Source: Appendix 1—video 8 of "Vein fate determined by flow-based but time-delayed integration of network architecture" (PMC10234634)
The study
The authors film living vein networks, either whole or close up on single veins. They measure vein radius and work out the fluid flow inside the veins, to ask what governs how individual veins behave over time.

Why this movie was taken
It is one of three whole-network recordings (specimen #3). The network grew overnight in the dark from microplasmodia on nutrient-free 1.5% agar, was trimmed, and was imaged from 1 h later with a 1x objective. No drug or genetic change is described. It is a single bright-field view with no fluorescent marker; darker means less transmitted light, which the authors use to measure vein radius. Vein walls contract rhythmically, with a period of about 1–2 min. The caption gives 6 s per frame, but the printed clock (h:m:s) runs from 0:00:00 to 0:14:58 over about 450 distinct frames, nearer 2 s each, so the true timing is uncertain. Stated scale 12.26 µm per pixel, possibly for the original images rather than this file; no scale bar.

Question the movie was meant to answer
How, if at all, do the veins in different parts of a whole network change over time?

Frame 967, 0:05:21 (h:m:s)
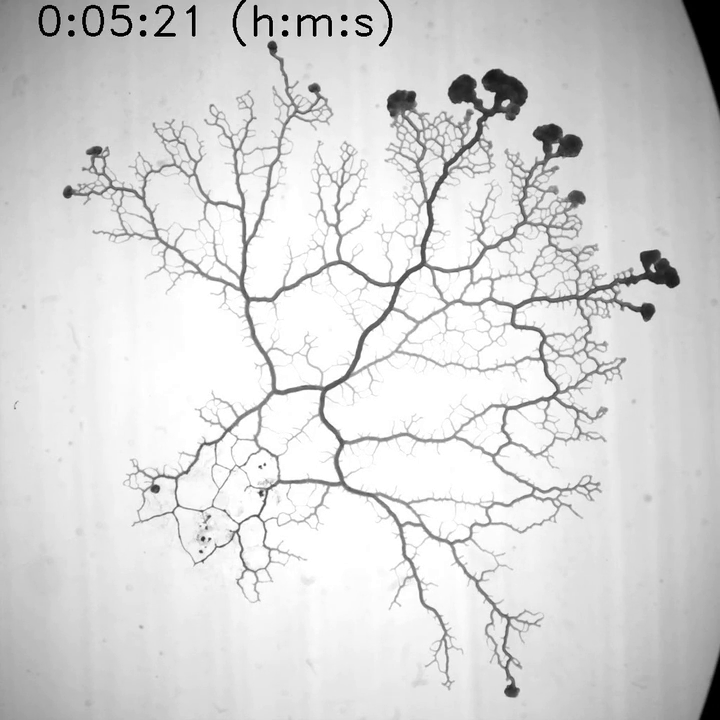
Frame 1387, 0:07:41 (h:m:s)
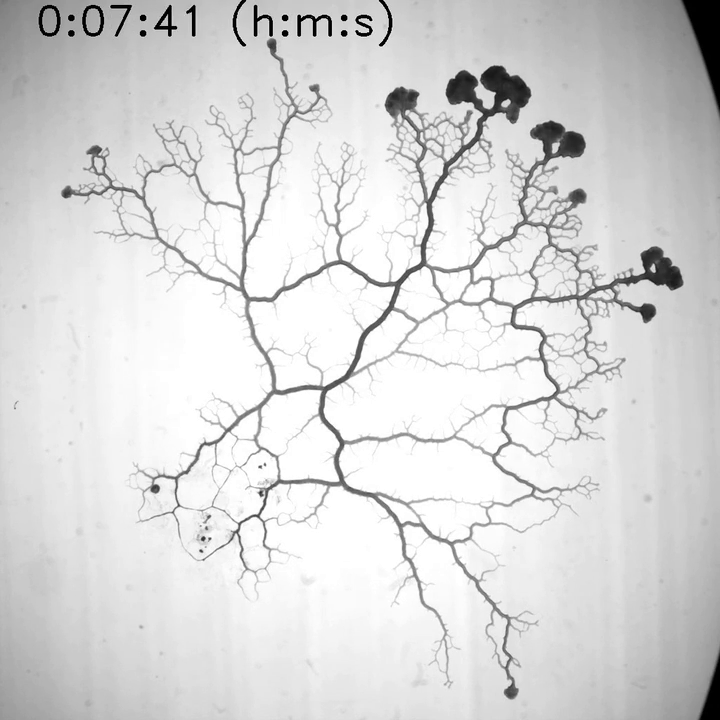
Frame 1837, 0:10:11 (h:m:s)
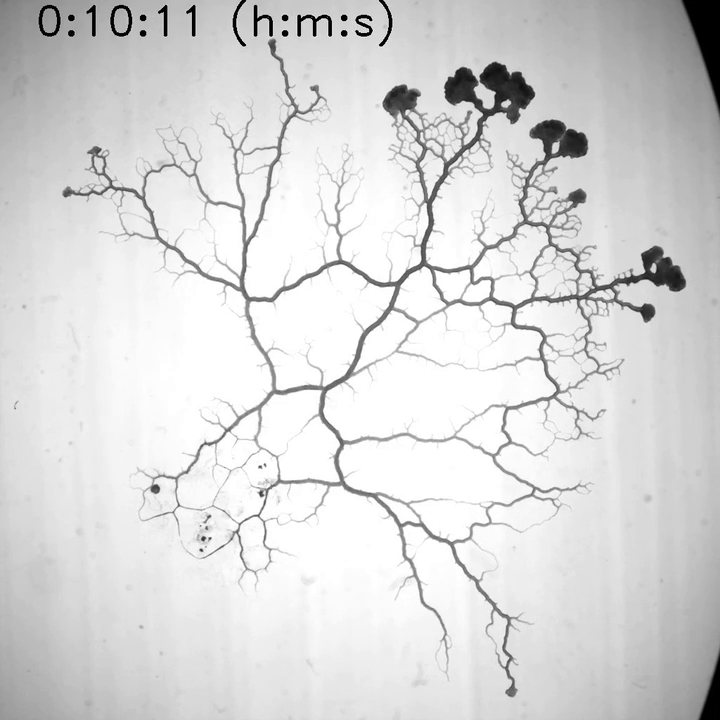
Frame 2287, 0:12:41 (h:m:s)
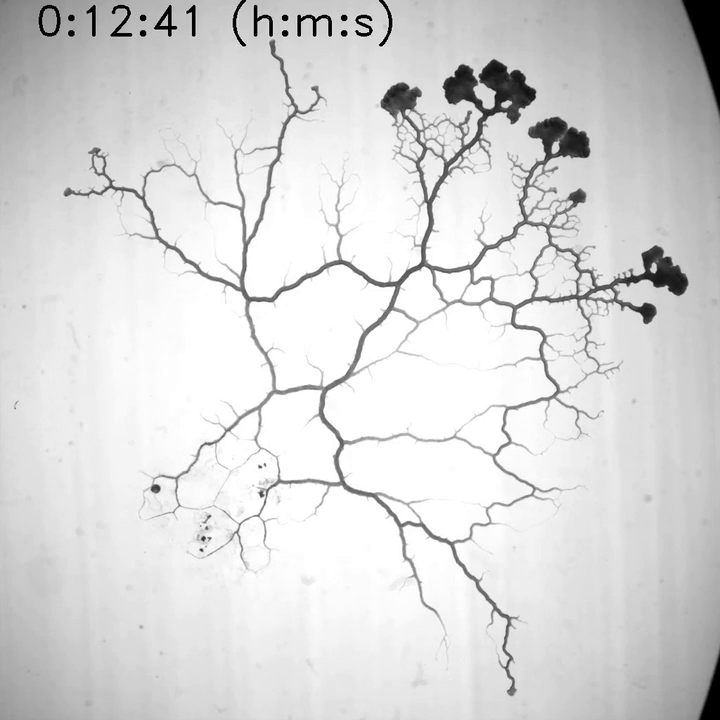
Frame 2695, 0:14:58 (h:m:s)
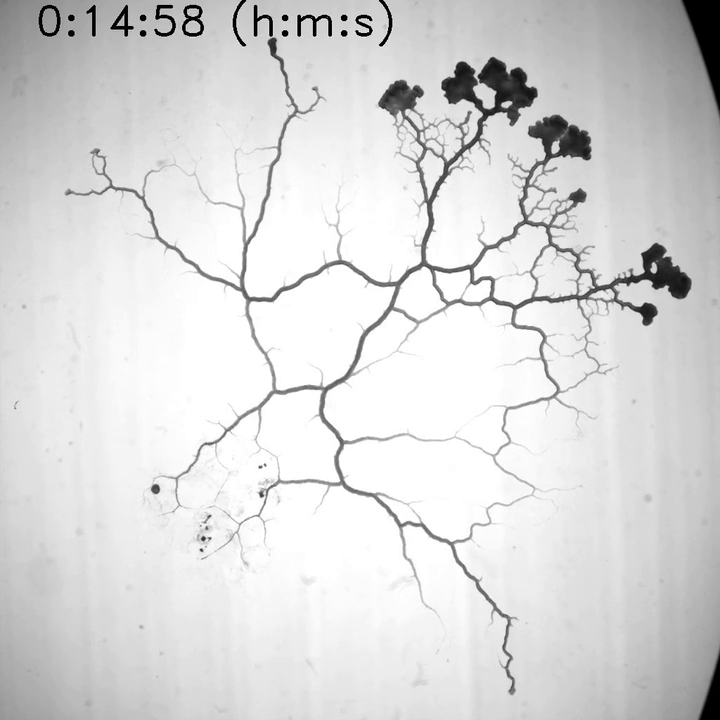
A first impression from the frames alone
Main routes seem to peak one after another, as if different donor regions drain in turn. Seen: the upper trunk darkens from about frame 693, is very dark around 847-1078, then eases. The descending right-hand vein is conspicuously dark around 1001-1155 and clearly thinner by 2618-2695. The arch looks strongest late, while the upper-right route also thickens late. Trunks therefore do not simply persist or shrink: several rise transiently, at different times. Inference: a vein may thicken while the mesh behind it is emptying through it and thin once that donor is spent, so trunk thickness would record the traffic of redistribution rather than a final architecture.

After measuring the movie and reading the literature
Slime mold trunk veins darken at different times
As one slime mold drains its fine mesh into a few growing lobes, one trunk vein darkens and fades mid-movie while two others darken late, but this timing does not follow the emptying of the regions each trunk drains.

This plasmodium empties its fine mesh and builds a few dark lobes: absorbance outside the lobes falls from about 12,300 to 6,500 while the lobes rise from about 960 to 4,860. The first reader saw main trunks peak in turn and proposed that each thickens while the region behind it drains.

The central test of that idea came out against it. Across 9 trunks, darkness and darkening rate follow the volume loss of a trunk's own donor mesh no better than that of mismatched meshes, at any of five lags. All 9 regions lose fastest before frame 800, yet the arch and upper-right route peak near frames 2400-2500. One trunk, the upper one, does fit the idea.

The sighting itself is partly right. The upper trunk gains about 70% in integrated absorbance and later loses much of it. The arch and upper-right route are darkest late. The middle step is missing: the descending right-hand vein is nearly as dark at the start as at any time, and its small bump coincides with the upper trunk's maximum. Only 8 of 44 thick segments rise and fall by 15%, most of them on that one trunk. Darkening with little widening leaves size, height and density unseparated.

A weaker link survives. Trunks tend to darken fastest when modelled net flow through them is high (mean r 0.29 against 0.05 for mismatched trunks), but individually in only 4 of 9, with the arch and two right-hand links failing and a common-shift rank of 6 in 100. Delayed, flow-driven adaptation, which the source paper reports with a mean delay of 116 s in this specimen, would produce it; passive filling would too. The flow is modelled, cause is untested, and I tested it in this movie only.

On the right side, the descending vein fades while a connector grows and its modelled flow reverses, and the paper's 80 min image shows the same end state. That is one case; strong anticorrelations are common here (40 of 190 pairs), and the connector's growth does not follow its flow.

Rising-and-falling thick veins recur in both other whole-network movies (24/56 and 8/18), and the paper plots such veins. What remains new is descriptive: the trunk timing in this specimen. Particle tracking in the upper trunk and connector would settle the cause.

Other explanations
1. Donor regions drain in turn (the reader's): about 7%. The test the reader proposed came out against it: volume-loss rate of each trunk's assigned mesh against its darkness, own r -0.29 v mismatched -0.30 (p 0.40), and no better than mismatched at lags of 100-800 frames (p 0.23-0.65); against darkening rate 0.10 v 0.08 (p 0.29), other lags p 0.12-0.82. Fastest loss falls before frame 800 in 9 of 9 regions (191-761), while arch and upper-right peak near 2400-2500. For: 1 trunk, the upper one, does follow its donors (rate r 0.75 at lag 0; darkness r 0.70 at lag 500). My donor assignments are by hand and simplify a looped network.
2. Route switching: the late connector/upper-right rise replaces the failing descending vein. About 35%, 1 case. For: r -0.99 between descending vein and connector after frame 1350; modelled connector flow reverses in both flow models; the 80 min image shows connector thick, descending vein thin. Against: 40 of 190 trunk pairs have r below -0.8; connector thickening does not follow its flow (r 0.08) and began while modelled flow was still in the old direction.
3. Passive filling by pressure: about 25%, not excluded.
4. Denser cytoplasm, not larger lumen: about 15% as main cause; untestable with this width measure.
5. Imaging artefact: below 3%; background steady, neighbouring veins change in opposite directions.

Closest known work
PMC10234634 (opened; source) is nearest. Same: veins that rise and fall, radius change lagging flow, redistribution when neighbours vanish. Differs: uses shear magnitude from oscillatory flow, not regional net drainage, and gives no trunk timing in specimen #3. What is left as new is descriptive: the two-group trunk timing and the connector switch in one specimen.
PMC10667701 (opened): states that tubes change thickness with cytoplasm flow, citing Tero 2007; different experiment.
PMC7958412 (tried, not available): tube-diameter memory, known here by title only.
PMC7810851, PMC11528663 (not opened; abstracts): network remodelling; no drainage order in the openings seen.

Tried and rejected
Direct donor-loss test, by level and rate at five lags: no link. Level of darkness against net flow: none. Wide-band absorbance mixed in side branches; replaced by cross-profiles. Evolving-conductance flow is partly circular; fixed-conductance version used. Oscillatory flow magnitude tracks darkness (r 0.55) but a larger vein pumps more, so it is not independent. FWHM as a size check failed its own calibration. Claim that trunks generally record past traffic: dropped, only 4 of 9 pass. True time scale unsettled: pulse period 71-96 file frames suits about 6 s per distinct frame.

